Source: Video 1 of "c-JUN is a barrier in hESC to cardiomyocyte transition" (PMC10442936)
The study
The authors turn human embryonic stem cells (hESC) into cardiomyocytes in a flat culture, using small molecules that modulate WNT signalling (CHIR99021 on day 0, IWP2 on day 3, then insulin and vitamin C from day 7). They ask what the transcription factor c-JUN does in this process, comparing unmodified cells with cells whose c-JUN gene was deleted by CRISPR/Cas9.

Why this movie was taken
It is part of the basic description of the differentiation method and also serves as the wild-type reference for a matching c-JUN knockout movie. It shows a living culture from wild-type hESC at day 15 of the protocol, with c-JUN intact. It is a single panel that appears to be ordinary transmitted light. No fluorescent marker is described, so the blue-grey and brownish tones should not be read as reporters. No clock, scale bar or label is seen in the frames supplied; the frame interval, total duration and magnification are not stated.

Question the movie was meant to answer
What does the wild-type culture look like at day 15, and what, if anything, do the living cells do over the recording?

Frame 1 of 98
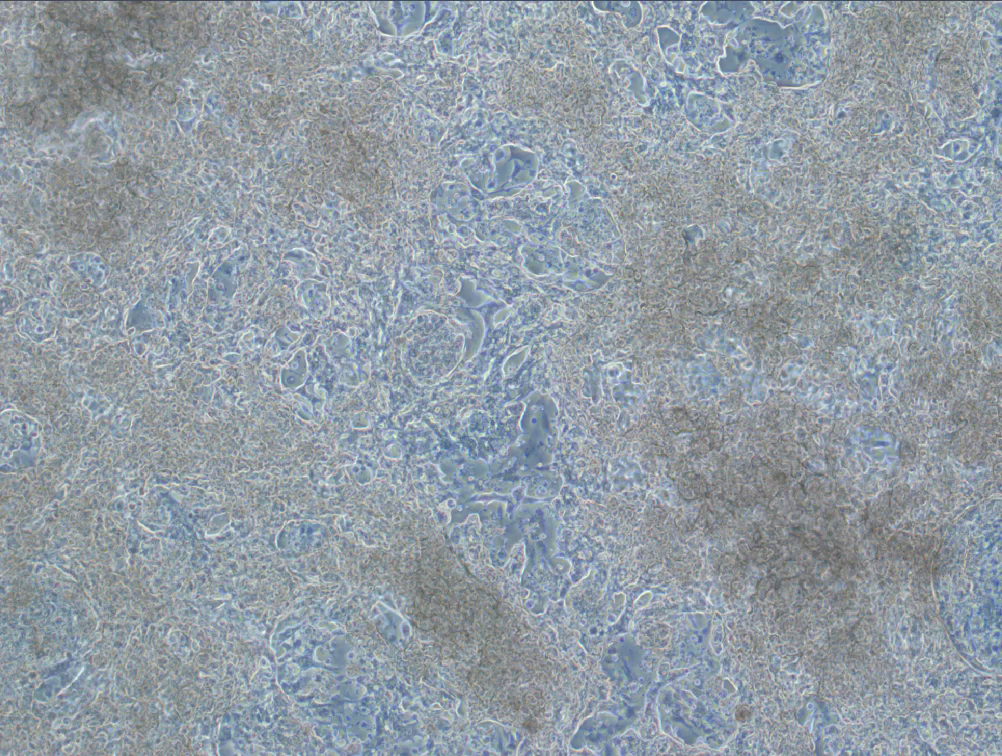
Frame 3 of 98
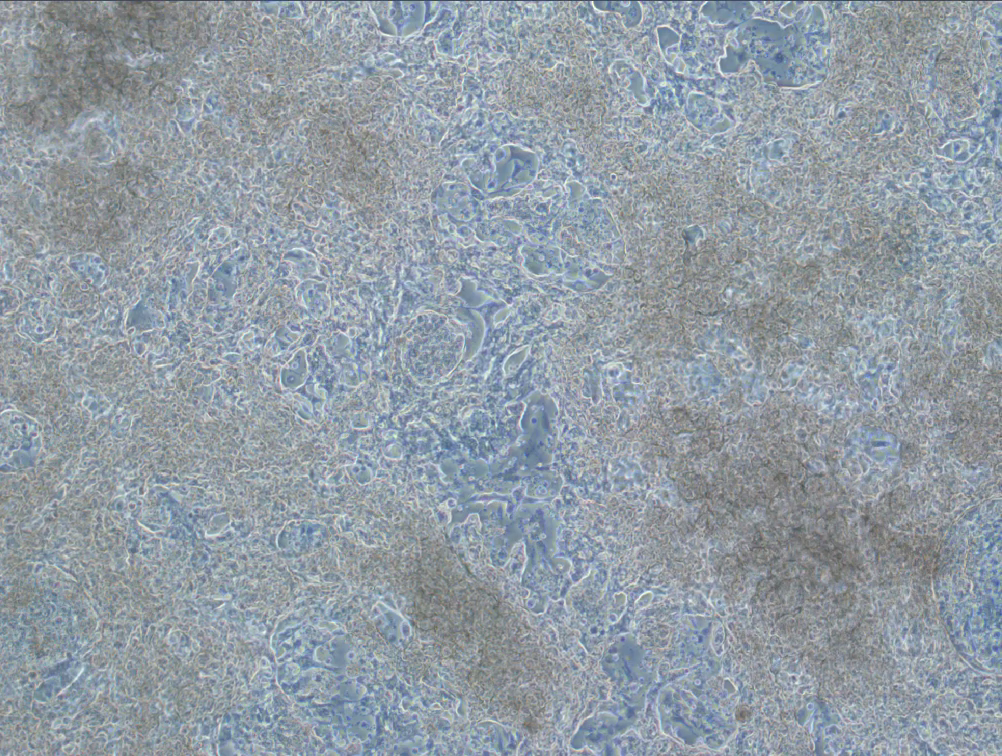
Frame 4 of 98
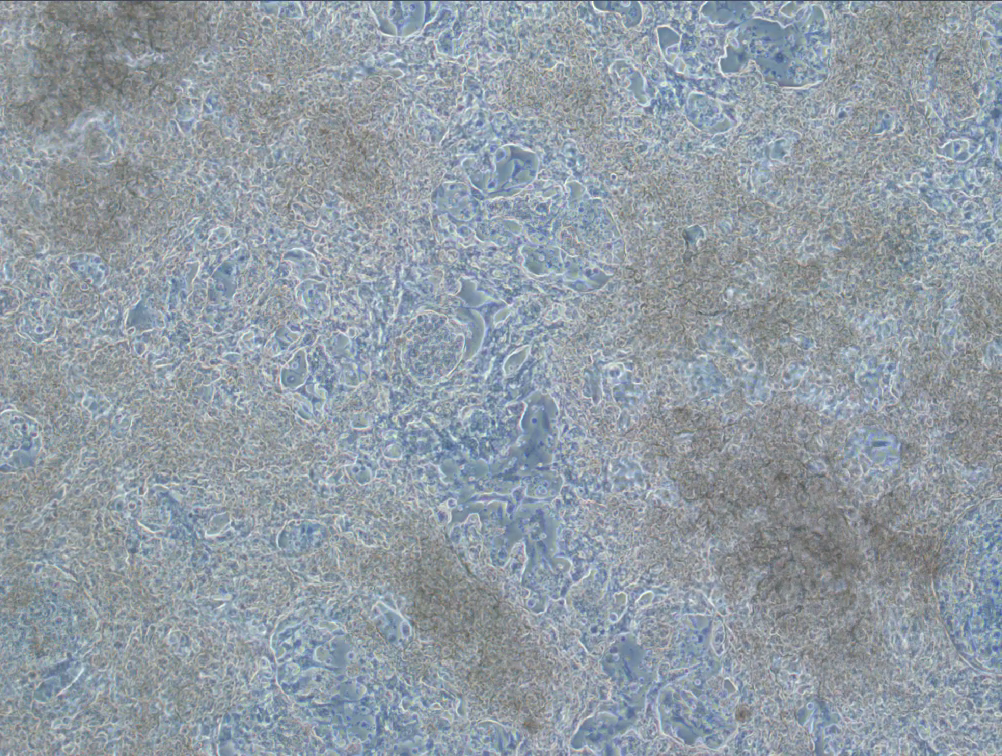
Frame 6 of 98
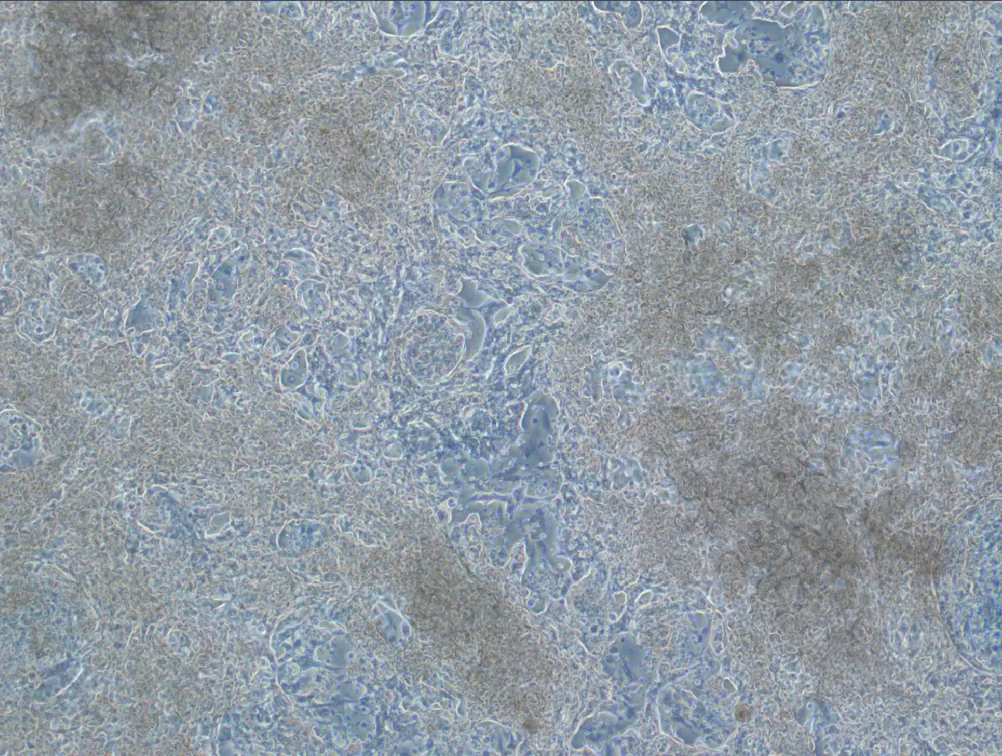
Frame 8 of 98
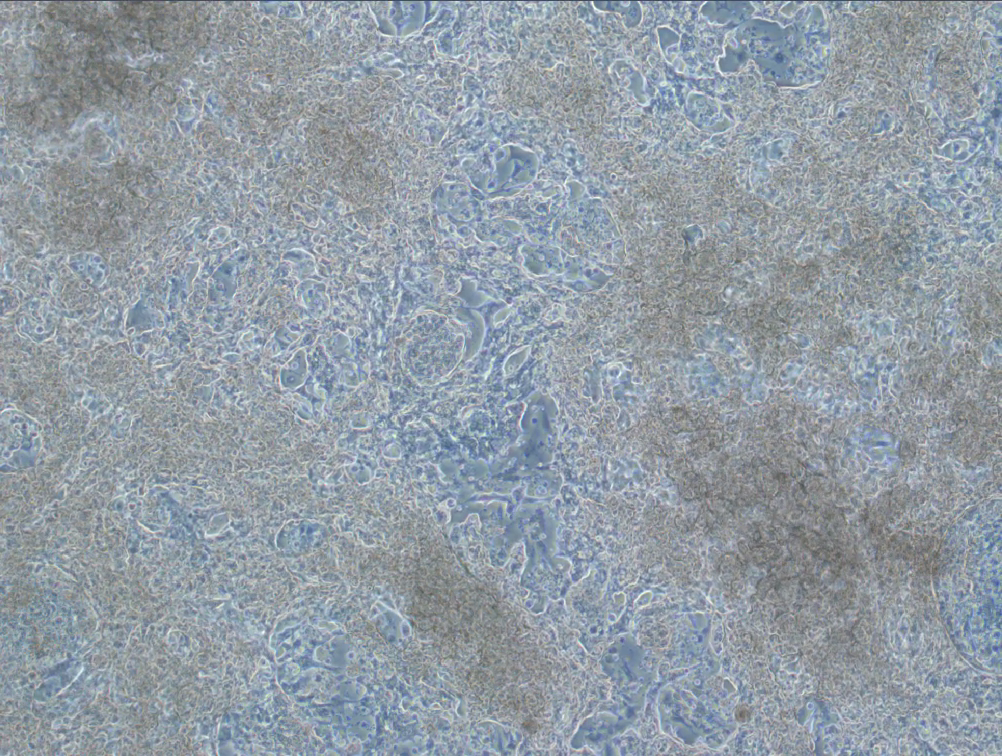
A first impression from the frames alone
Patches beat at one rhythm but up to about half a cycle apart. Seen (tracking in my earlier notes): all patches share a period of about 7.4 frames. The outer zone shortens one to two frames after the far side, and the neighbour about two frames after that, in a repeated order. Known: connected human stem-cell cardiomyocyte sheets usually conduct fast enough for one microscope field to shorten almost together within a beat. Inference: a lag this large suggests that continuous conduction across one sheet is not the whole story. Discontinuous conduction through thin strips, detours around flat cells, or several phase-locked pacemaking groups could produce it. The missing clock and scale bar prevent a velocity estimate, and the order of shortening need not be the order of excitation.

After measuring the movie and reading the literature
Slow contraction wave sweeps the heart-cell sheet
In this one field all moving tissue beats at one rhythm, but in 12 of 12 timed beats the contraction passed in the same order from the left, along the bottom and up the right side, taking more than half a beat, with one sharp line near the top where neighbouring tissue is about half a beat out of step.

What could not be tested comes first. There is no voltage or calcium signal, no pacing, no gap-junction block, and no frame interval or scale for the movies. So the timing of contraction is seen; its electrical cause is inferred, and no velocity can be given.

This day-15 human culture beats throughout, apart from islands of flat or vesicle-like tissue that barely move. The first reader reported patches that share one rhythm yet shorten up to half a cycle apart. That is confirmed. The period is 7.37 frames, shared by 2,873 of 2,979 moving tiles.

Tissue displaced in opposite directions can look half a cycle apart when it contracts together, so I timed motion by squared speed, which has no sign. Motion peaks on the left at 0.5 frame, bottom centre 1.8, bottom right 2.8, right 3.45 and upper right 4.9. This order held in 12 of 12 beats, although the total lag varied from 3.4 to 5.6 frames. Both movie halves agree, as does a measure without tracking; a synthetic synchronous movie shows almost no spread.

The picture is not mainly one of separate patches. Most of the field is a smooth gradient: a contraction wave. One seam at the top separates tissue about half a cycle apart. Amplitude does not fall along the path, which argues against passive pulling. A slow wave with local block explains this best. The reader's idea of discontinuous conduction fits only locally, and whether flat islands cause the seam is untested.

Could the wave circulate? Upper-middle tissue moves just before the left, and 18 of 24 map settings show net rotation of one sign. But six do not, the singularity lies at the seam or image edge, and the left beat at about full strength while the upper left faltered. I give re-entry about 0.2. Contraction order can also differ from excitation order (PMC7511828).

Spatial lags recur in two of three other movies, the knockout (V2) and a wild-type control (V3). V4 failed the second measure. With one movie per condition, nothing follows about c-JUN or KDMi.

The paper reports only spontaneous contraction, does not mention waves or conduction, and its authors say beating strength was not measured. The nearest opened paper, PMC5715012, images contraction waves and drug-induced spirals by motion in human stem-cell cardiac sheets. What remains is one more, drug-free example: clean, but ordinary.

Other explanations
1. Circulating wave (re-entry). For: phase advances counter-clockwise; upper middle (7.5) fires between upper right (4.9) and the next left beat (7.9). A net phase singularity was found in 18 of 24 combinations of smoothing and data half, always of the same sign. Against: none in 6 of 24; in the maps displayed it lies at the incoherent seam or image edge, where phase is poorly defined; and when the upper left weakened for two beats (gain 0.59, 0.46 at frames 51-59) the left stayed at about full gain (1.0-1.2 and 0.96-1.1). About 0.2.
2. Several phase-locked pacemaker groups. For: early sites at left and upper middle, and a seam between unlike phases. Against: smooth gradient elsewhere, one period. A second focus at the upper middle is not excluded. About 0.15 as a contributor.
3. Passive pulling. Against as main cause: amplitude does not decay along the lag (the model is simple and is my inference). May explain low coherence at the seam. About 0.07.
4. Fast excitation with variable excitation-contraction delay (PMC7511828). Not testable here; a smooth gradient above 4 frames makes it less likely. About 0.1.
5. Sign, drift, encoding or tracking artefact. Rejected by the sign-free and flow-free measures and the synthetic movie. Under 0.03.
The options overlap, so the figures are not exclusive.

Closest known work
Nearest: PMC5715012 (opened at passages). Motion-vector imaging of human iPSC-derived cardiac tissue sheets, including sheets with non-myocytes; one-way contraction-relaxation waves in normal beats and drug-induced spiral re-entry. Same: contraction wave seen from motion. Differs: engineered 3D sheets, field potentials recorded, re-entry after drugs.
PMC7511828 (opened at passages): motion vectors and field potentials in iPSC-CM sheets; contraction starts at several sites while excitation spreads one way. It warns against reading conduction from motion.
PMC7210299 (opened at passages): optical mapping; heterogeneous differentiating iPSC-CM layers with unstable wavefronts and possible re-entry; replated and paced.
PMC4585316 (opened at passages): slow, more heterogeneous conduction (5.5 cm/s) in murine stem-cell cardiomyocyte strands.
PMC7031392 (abstract only): circulating waves in iPSC-CM rings.
Left as new: only that an unpaced, drug-free day-15 hESC culture shows such a wave, with a lag above half a cycle and a seam, in a movie published as an example of beating.

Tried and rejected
Claim that all three other movies repeat it: withdrawn, V4 failed the flow-free check. Signed areal strain gave patchy half-cycle reversals between shortening and stretched tissue; not used for lag. Minimum-speed time was noisier but similar in order. Scale from the Fig 1A bar abandoned: illegible and not the same field. Wenckebach-like lengthening of left-right lag seen at single points was not reproduced by region-wide fits. Re-entry by singularity count: 18 of 24 settings show net rotation, 6 do not, located at seam or edge; left open, not claimed. Passive pulling alone: disfavoured by amplitude. Drift and focus: brightness 156.1-156.5, whole-field motion 0.13-0.17 px. Frames 1-2 are near duplicates and were left out.

